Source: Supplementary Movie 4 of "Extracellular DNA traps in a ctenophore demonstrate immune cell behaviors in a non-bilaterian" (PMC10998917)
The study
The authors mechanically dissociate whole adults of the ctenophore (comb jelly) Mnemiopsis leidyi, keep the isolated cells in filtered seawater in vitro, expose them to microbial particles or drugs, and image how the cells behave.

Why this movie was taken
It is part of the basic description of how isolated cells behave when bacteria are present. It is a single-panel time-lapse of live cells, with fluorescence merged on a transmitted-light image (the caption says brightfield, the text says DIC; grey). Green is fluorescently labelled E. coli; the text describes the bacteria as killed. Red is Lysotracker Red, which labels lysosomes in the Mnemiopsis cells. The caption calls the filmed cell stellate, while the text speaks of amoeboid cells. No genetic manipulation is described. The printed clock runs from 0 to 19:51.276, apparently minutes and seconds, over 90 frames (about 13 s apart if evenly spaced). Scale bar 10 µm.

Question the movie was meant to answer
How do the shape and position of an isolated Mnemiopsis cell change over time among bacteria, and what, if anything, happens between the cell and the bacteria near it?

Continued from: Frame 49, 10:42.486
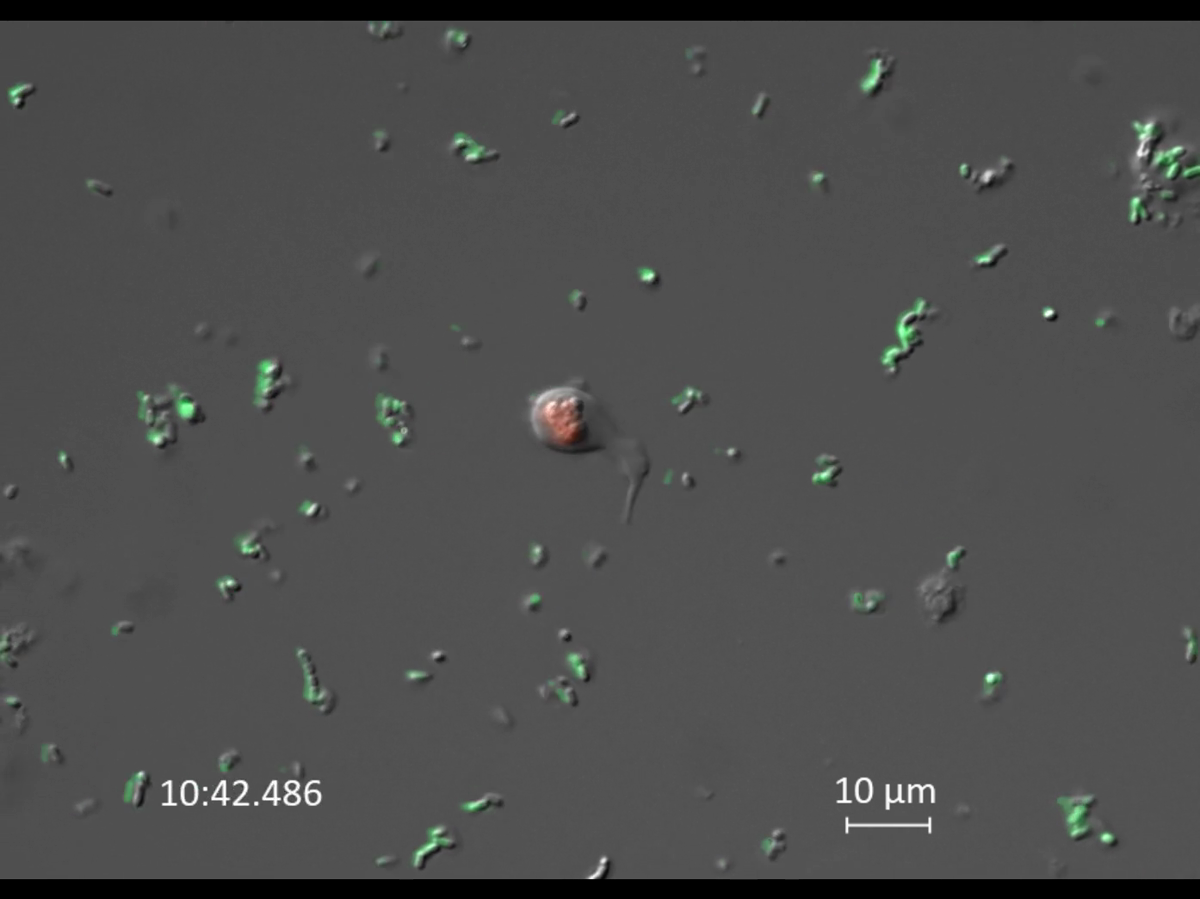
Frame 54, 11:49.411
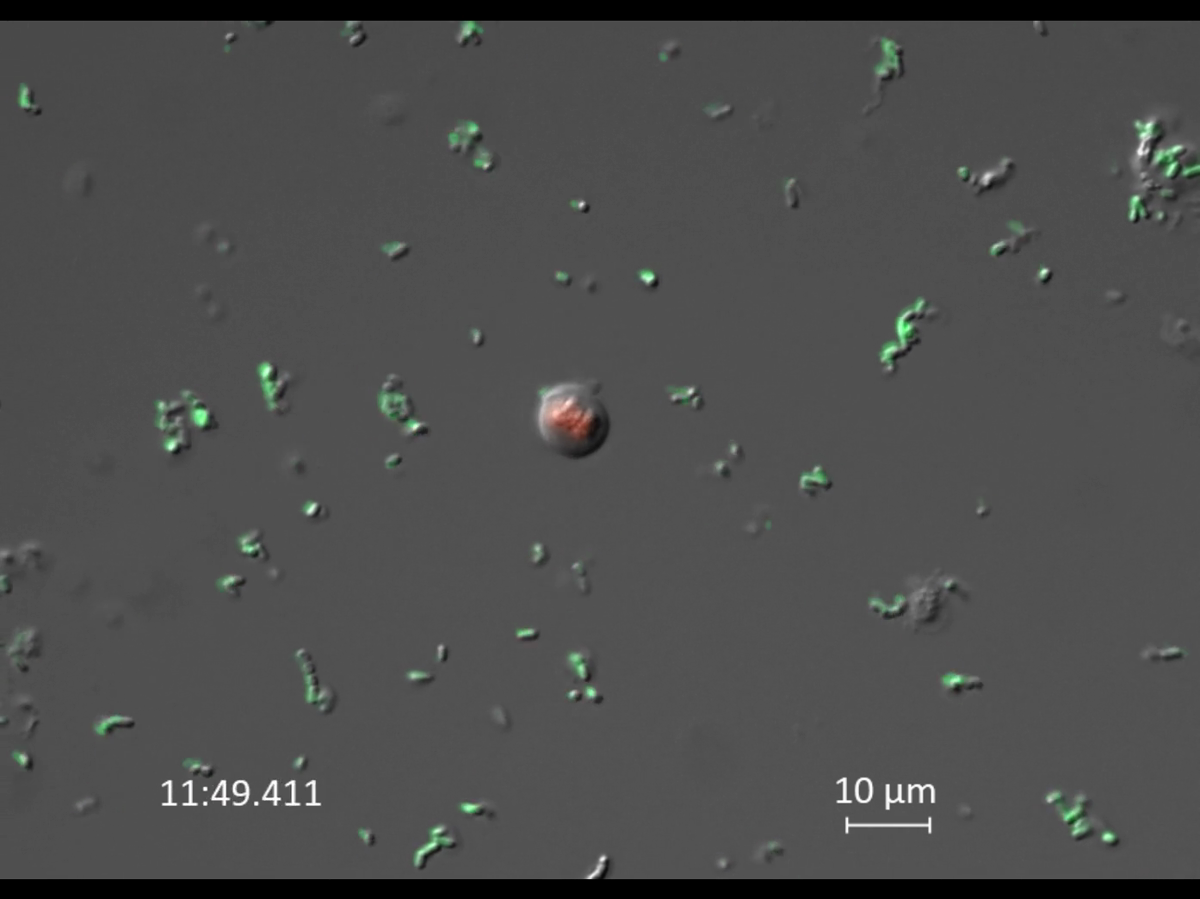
The central cell has drawn its long process back in and rounded up, bringing no visible prey with it. The process first curled in closer, its tip still about 6 µm beyond the body after 27 s. It was gone as a distinct arm 13 s later, leaving only a faint blur beside the body. Its cytoplasm probably flowed back into the cell: a clear crescent appeared on that side, the body widened from about 8 to 8.5–9 µm, and no detached fragment is visible. A weakly anchored extension collapsing as its actin disassembles and the cortex contracts would fit, though neither was tracked; part of it may have swung out of focus first. The neighbouring bacteria stayed outside, so this reach ended as probing rather than capture.

The nearly spherical shape then held for about 27 s, broken only by two small corners on the far side. One carries bacterial signal that was present at every time point, very faint at first and then stronger, so the earlier attached bacterium probably stayed on the rim. The elongated Lysotracker cluster has turned by about 40° into an oblique band without clearly spreading, probably as returning cytoplasm pushed the lysosomes round, and still shows no clear bacterial signal.

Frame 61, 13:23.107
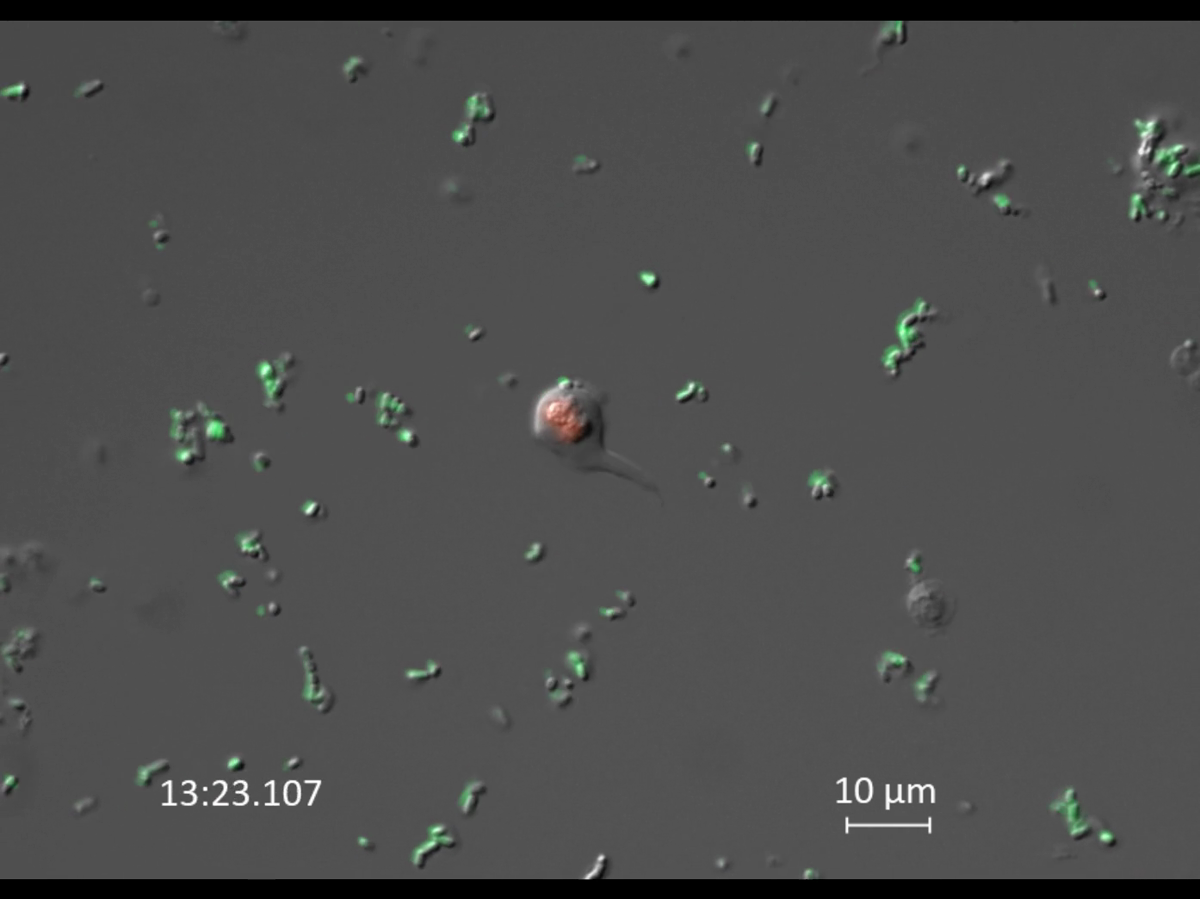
The central cell has launched another long process and swung it around its body, while bacterial signal stays on the opposite rim. The process first appeared as a blurred extension within 13 s. It came into focus by about 40 s with a slightly swollen tip, then kept turning through roughly 140–150° and thinned into a taper about 9–10 µm long. The steady sweep in one direction suggests a weakly anchored extension turned by cortical remodelling, though flow could help. Its visible tip touches no bacterium, and the body stays in place, so this is probing rather than crawling.

The bacterial signal brightened and persisted throughout, but it was not fixed: over about 40 s it shifted 2–3 µm along the rim, in the opposite rotational sense to the process, and then stayed put. A bacterium riding on moving cell surface, or rolling along it, would fit, which strengthens the case for attachment. A second small body, probably another bacterium, may now adjoin it. Both still protrude at the edge, without a visible cup.

The Lysotracker band has turned partway back and shifted about 1 µm away from the process, perhaps as cytoplasm redistributed. No bacterial signal is evident within it, so uptake remains unproven.

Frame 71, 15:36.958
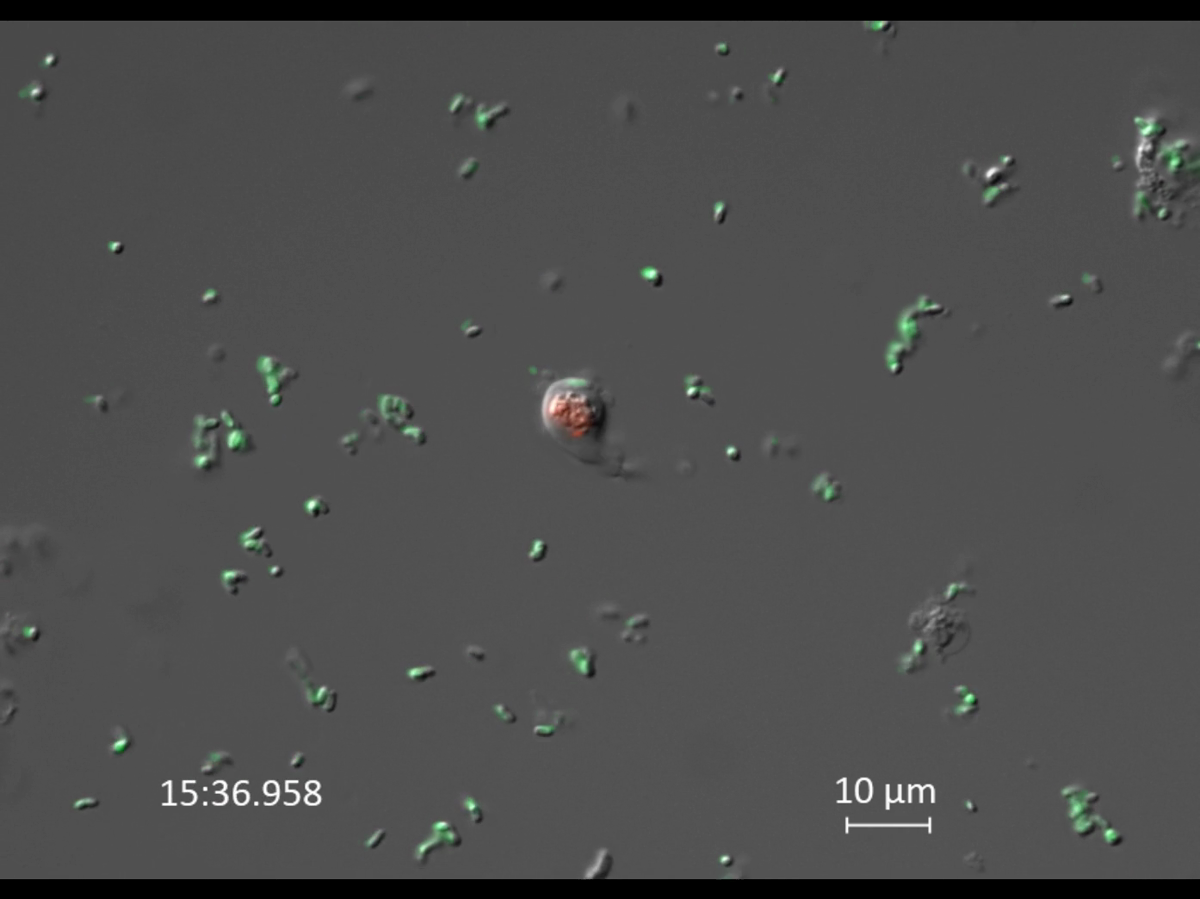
The central cell still probes without travelling, while a nearby granular body looks like the remains of a dead or dying cell with bacteria attached. The long process broadened into a blunt-tipped arm within about 40 s, swung toward the opposite side, tapered again, then swung partway back and faded, thin and blurred. That reversal weakens my picture of a steady one-way sweep and suggests a flexible, poorly anchored extension. The tip retained no visible prey.

Bacterial signal persisted on the far rim for another 134 s, so attachment there is now well supported. It finally lies lengthwise just within the cell outline, with other small bodies beside the margin. This could be partial wrapping, or a bacterium lying over the edge. The Lysotracker cluster resolves into separate rounded compartments, one bright one sitting apart at the edge facing the process, without clear bacterial signal.

The granular body, about 6–7 µm wide and lacking visible Lysotracker, was already loose and granular early in the movie. It starts this interval briefly compact and round, then within 27 s is a loose mass again; a thin-walled bubble stays beside it throughout. This looks more like debris turning or resettling than a fresh rupture. A short chain of bacteria stays about 4–5 µm from its centre as it shifts, so they are probably stuck to it. Sticky lysed contents or an extracellular trap could hold them; there is no DNA label.

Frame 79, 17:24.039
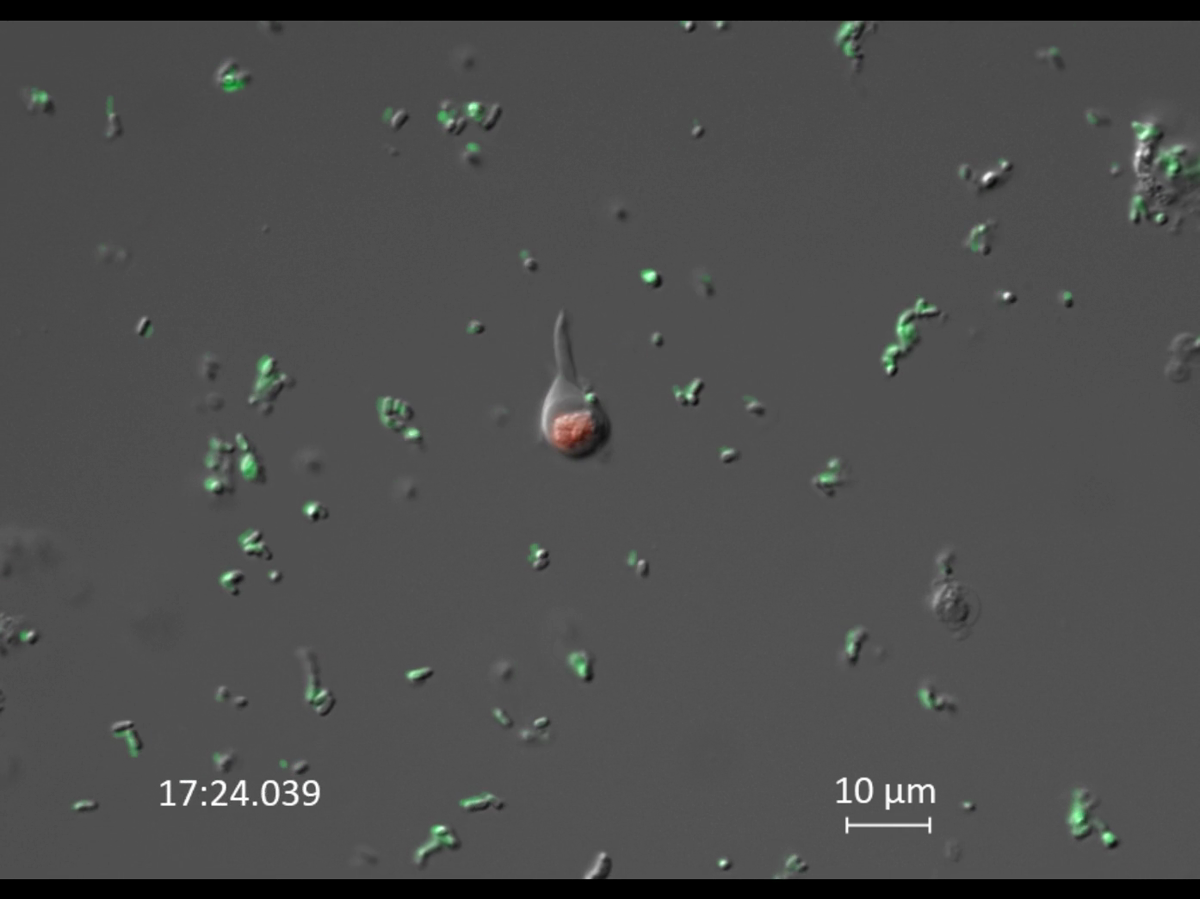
The central cell has drawn in its old process, rounded up, and sent out a new one from the side carrying the bacterium. The old process swung sideways, was lost as a distinct arm within about 40 s, and left a nearly spherical body. A process roughly 10 µm long then appeared in a single 13 s step. That is at least 0.7 µm/s if it grew in that time; a faint blur just before suggests that part of it may have swung into focus instead. It has since thickened, shortened slightly and swung a little, merging with a cone of clear cytoplasm. Contraction pushing cytoplasm into the process may add to actin growth here; the Lysotracker cluster sits 1–2 µm farther from its base, with a flattened near edge.

The bacterium first lay lengthwise outside the rim, then shifted along it to the shoulder of the new process, where it bulges outward. This weakens the partial wrapping I suggested and favours a mobile surface attachment. The Lysotracker cluster shows no bacterial signal.

The granular remains are now a more compact core within a thin halo. Other bacteria have drifted off, but the short chain still sits about 4–5 µm from the core and moves with it, so these are probably bound to the debris. Lysis remains the simplest origin, and a trap cannot be excluded.

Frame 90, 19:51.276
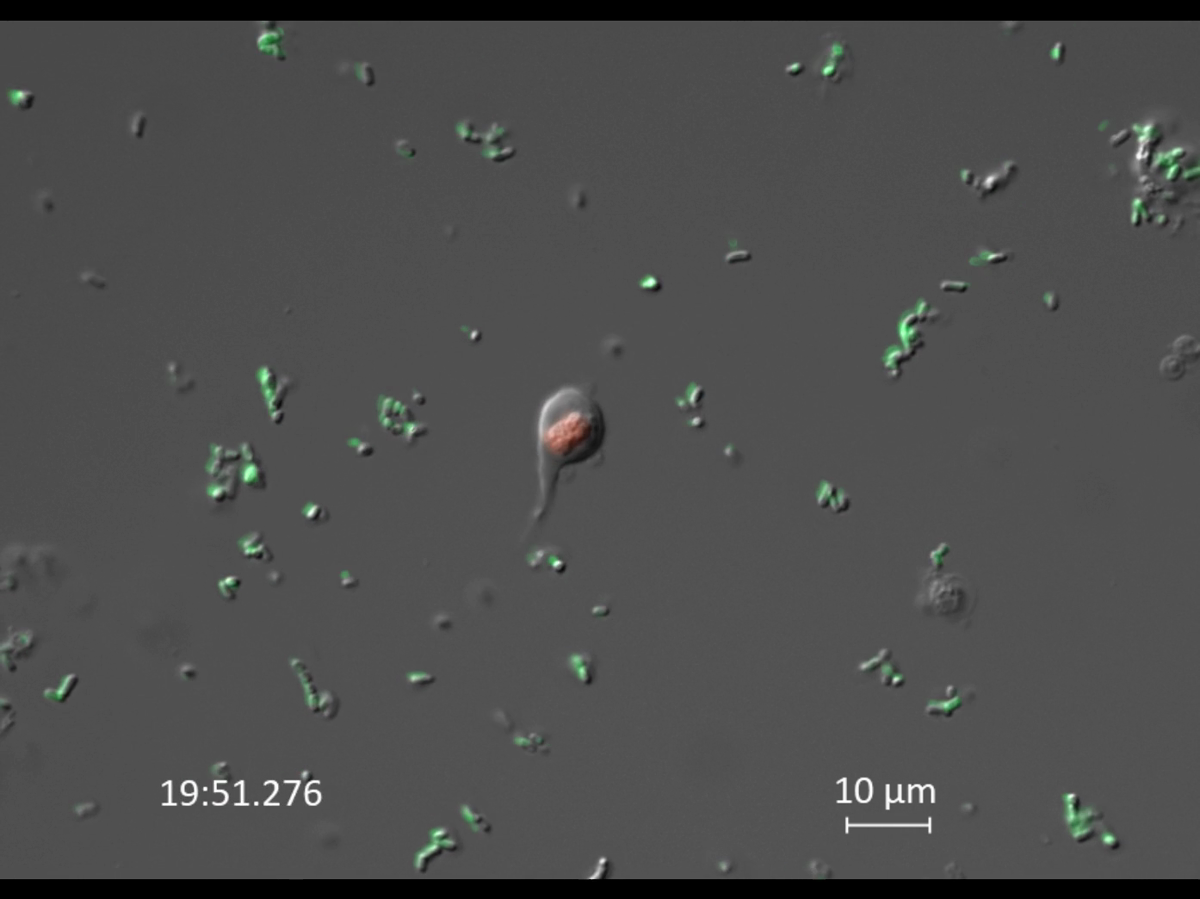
The central cell ends as it has behaved for most of the movie, probing from one spot, and it now shows no bacterium held at its edge. The bacterial signal on its shoulder dimmed within 13 s to a trace at, or just inside, the outline and was gone 13 s later, as the process thinned and lengthened. No cup appeared, and none of that signal is evident in the Lysotracker cluster afterwards. Uptake, release and movement out of focus all remain possible.

The process swung about 90° and curved until its tip met a small, bacterium-like body. As the process shortened over the next 27 s, a similar body lay 3–4 µm and then 5–7 µm closer to the cell, ending beside a ragged lamella, after which it could not be followed. This may be a brief retrieval, but the body showed no bacterial signal on the way in and could be a knob of the process itself. Two thin strands then projected from nearly the opposite side to the original process. They became one thicker process, now about 10 µm long. One extension may have swept around, but collapse and replacement fits equally well.

The granular remains still have a faint halo and their attached chain of bacteria. Overall, the movie supports rapid reshaping and long but loose bacterial contact, without clear travel or proven engulfment.

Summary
A single lysosome-rich *Mnemiopsis* cell remodels its surface rapidly but stays in one place, while killed bacteria drift around it. At first it is spread and angular, with ragged lamellae that come and go within tens of seconds (0:00–3:21), probably through actin turnover and cortical contraction; neither was labelled. From about 3:35 it makes long, tapering processes that swing, bend and retract, including one that sweeps past bacteria at 9:49–10:42 and is drawn in by 11:49. Between processes the body rounds up. It ends with an approximately 10 µm process at 19:51, its body only 1–2 µm from its starting position.

Bacterial signal sits on its margin from about 3:34 to 17:37. It is nearly lost at 6:28–6:55, faint at 7:08–7:35 and 10:42–10:56, and otherwise distinct. It pivots and works its way around the rim from the lysosome-rich side to the far shoulder, which suggests loose, mobile attachment, probably of one bacterium, though replacement between frames cannot be excluded. The Lysotracker cluster loosens once and turns repeatedly, but never shows clear bacterial signal, so digestion was not seen.

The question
The movie answers the shape question clearly. The cell changes from stellate (0:00, 2:54) to rounded (6:41, 11:49) to long-tailed (10:42, 19:51). It answers the position question mostly: against clumps that stay put, the body shows no net travel beyond 1–2 µm, although its processes reach about 10 µm or more. This is not a limit of the cell type: a stellate cell in Supplementary Movie 1 moves roughly 70 µm in 10 minutes.

The bacterial question is answered only partly. Frames at 4:41, 5:48, 9:49 and 15:37 support lasting contact, probably adhesion. The caption describes this cell as phagocytosing, but no cup or internalised bacterium is visible in this focal view. The last rim signal fades at 17:37 to a trace at or just inside the outline and is then gone, without appearing among the lysosomes. Release, loss of focus and unseen uptake remain possible, as would dimming of the label inside an acidic compartment if that label is pH-sensitive, which is not stated.

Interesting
First, one cell passes through stellate, rounded and tailed forms within minutes. "Stellate" may therefore be a state rather than a fixed cell type. Supplementary Movie 5 fits this, since a cell with two long processes rounds into a sphere. I am confident of the shape changes, less so of that reading. Tracking many cells, with later single-cell marker staining, would test it.

Second, contact outlasts the protrusions: processes last from seconds to a few minutes, while signal stays on the rim for about 14 minutes. In mouse macrophages, too, filopodia typically retract within two minutes while contacts with surface-bound *E. coli* can last up to 40, and pick-up needs a lamellipodium pushed under the bacterium [PMC3791455]. Whether this cell lacks that step is a guess. Live actin imaging, a membrane dye and fast 3D imaging would show whether a cup ever closes.

Third, a granular, Lysotracker-poor body with a thin halo is present from 0:00 and keeps a short chain of bacteria about 4–5 µm from its centre for most of the movie, even as it wanders several micrometres. Lysis after dissociation is the likeliest origin, with bacteria stuck to the contents; an extracellular trap is a weaker guess. An impermeant DNA dye, histone staining and DNase treatment would distinguish them.

